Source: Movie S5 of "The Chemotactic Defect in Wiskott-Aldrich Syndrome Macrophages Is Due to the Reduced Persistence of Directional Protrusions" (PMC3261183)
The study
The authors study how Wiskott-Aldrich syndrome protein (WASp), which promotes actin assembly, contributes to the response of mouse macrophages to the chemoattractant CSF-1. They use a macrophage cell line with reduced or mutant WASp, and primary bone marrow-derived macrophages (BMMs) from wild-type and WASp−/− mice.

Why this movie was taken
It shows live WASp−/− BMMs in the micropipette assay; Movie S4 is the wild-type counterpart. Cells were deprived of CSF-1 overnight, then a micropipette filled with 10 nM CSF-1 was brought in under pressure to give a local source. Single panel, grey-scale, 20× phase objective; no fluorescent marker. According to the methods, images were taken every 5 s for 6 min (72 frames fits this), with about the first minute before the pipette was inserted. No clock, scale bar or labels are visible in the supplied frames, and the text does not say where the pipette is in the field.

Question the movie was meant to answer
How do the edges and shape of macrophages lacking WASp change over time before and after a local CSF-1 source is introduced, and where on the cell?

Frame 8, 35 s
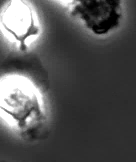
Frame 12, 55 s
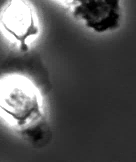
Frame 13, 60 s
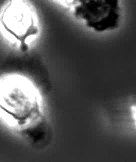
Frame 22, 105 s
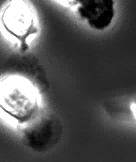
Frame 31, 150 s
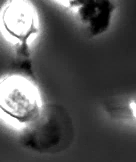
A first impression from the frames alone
An already active protrusion turns its growth toward the CSF-1 source instead of a new front starting. Seen: the rounded protrusion exists by 50-60 s. After the pipette appears, its pipette-facing rim expands into a smooth, thin, convex sheet (about 80-150 s) while its outer end, which led before, slows. Established: CSF-1 can act through Rac, WAVE2 and Arp2/3 without WASp. Inference: the gradient may redirect an existing actin-rich site, leaving steering possible without WASp while choice of site and persistence are impaired. There is one such cell and no buffer-only pipette, so chance turning or flow remains possible.

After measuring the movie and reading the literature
Growing macrophage bulge turns toward the chemical source
In one immune cell lacking the protein WASp, a bulge that was already growing downward swung its growth about 40 degrees toward a growth-factor pipette, starting 15-25 seconds after the pipette arrived; a second bulge on the same cell shrank instead, and without a blank-pipette control the cause is untested.

The cause of this turn cannot be tested here: there is no buffer-only pipette, no second pipette position and one tracked protrusion, in one of three cells in view. What can be tested is whether the turn happened, and it did.

A macrophage without WASp makes a protrusion on its own, before any chemoattractant is present. It emerges from the cell's bright halo during the first 35 s and is a round sheet with a dark core by 40-55 s. The CSF-1 pipette arrives at 60 s. Growth pointed about 58 degrees below the horizontal, then 64 degrees until 75 s, and afterwards swung to 44, 30 and 21 degrees by 115-155 s; the visible pipette end lies about 16 degrees above the horizontal. The rim nearest the pipette went from 7.4 to 14-17 px/min, while the old leading end fell from 18.6 to below 1 px/min. This held over 24 tracker settings.

Several measurements limit the reading. The near rim was already advancing before the pipette. The old tip slowed, and total growth dipped, before the direction changed. The direction drifts back to 37 degrees at 155-175 s. The same cell had another protrusion, above, which shrank after the pipette came: one of two turned. A new sheet then did start on the upper right rim at 205-245 s, so the cell did not rely only on the old front. The turned sheet stalled at about 165 s and later retracted.

Timing and direction favour CSF-1, and growth toward an outflowing pipette argues against passive pushing; I give this 50%. A protrusion travelling round the rim by itself would also look like gradual rotation, and such travel without a cue is known. Rac and WAVE2 are inference only; the paper's blots are bulk data.

None of the four other movies shows an actively growing protrusion turning. In two, a wild-type macrophage and the Y291F line, the pipette-facing part of a nearly still front extends; in the control and knockdown lines it does not. Biasing an existing front is therefore not peculiar to WASp loss.

The paper reports directional but short-lived protrusions and plots onset, duration and rate. It does not separate old from new protrusions, and its one-line kymograph, flat to 2 min, does not show the turn. Steering of existing fronts is well described in neutrophil-like cells and Dictyostelium. This is one more case of a known kind. The one lead is that the turn began within 15-25 s, against a mean onset of about 100 s, which needs many cells and buffer controls.

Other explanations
1. Spontaneous lateral travel of a protrusion around the rim: about 30%. For: rotation is gradual, and a second sheet later appears further round the same way at 205-245 s; travelling lamellipodia without a cue are known (PMC3914813). Against: no rotation in frames 8-16, then it starts soon after entry. The baseline is too short to exclude it.
2. Geometry or local exhaustion (the old tip reaches its adhesion or tension limit and growth goes where space is free): about 14%. For: the old tip slows and area growth dips before the direction changes. Against: no obstacle visible, the frame edge lies beyond the stopped edge, and area growth recovers on one side only.
3. Pipette flow or mechanical disturbance: about 5%. Passive outflow should push away from the tip, and the sheet grows toward it; flow-sensing is not excluded without a buffer pipette.
4. Imaging or tracking artefact (halo, focus, pipette glare): about 1%. No splice or jump apart from pipette entry; the 0-20 deg edge lies on dark background; result stable over 24 tracker settings.

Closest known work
Nearest: PMC10553818 (opened): HL-60 neutrophil-like cells given PI3K light input at one lateral edge turn continuously, without depolarising and repolarising, and favour stimuli near the existing front. Same: an existing front is steered. Differs: cell type, light input, many cells, WASp present. It cites Gerisch and Keller 1981 on micropipette reorientation of granulocytes (not opened).
PMC3261183 (source, opened): same cells and assay; directional but short-lived protrusions; no account of redirecting an active protrusion in the passages read.
PMC2729408 (opened): Dictyostelium steer mainly by biasing pseudopods split from existing ones; steeper gradients are needed for de novo ones. Differs: organism, successive pseudopods.
PMC3914813 (opened): lamellipodia start and travel laterally without a cue; basis for the main rival.
PMC3037472 (opened): review; WASp needed for myeloid polarity and podosomes; fits poor persistence.
PMC3562318 (opened): Nox2-/- BMMs lose CSF-1 chemotaxis and persistence; no turning of single protrusions in passages read.
Left as new: only the single instance in a WASp-null macrophage.

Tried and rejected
First edge tracker followed the dark core, not the thin sheet; replaced, overlay checked by eye and varied over 24 settings. Tracks at -40 to -10 deg before about frame 18 are unreliable because of the halo and are left out of the main numbers. Matching Fig. 4A's kymograph to a line in the movie failed twice. S3 and S4 were judged by eye and kymograph only. The upper protrusion and the other two cells of S5 were judged by eye only. No test over cells is possible with one case.

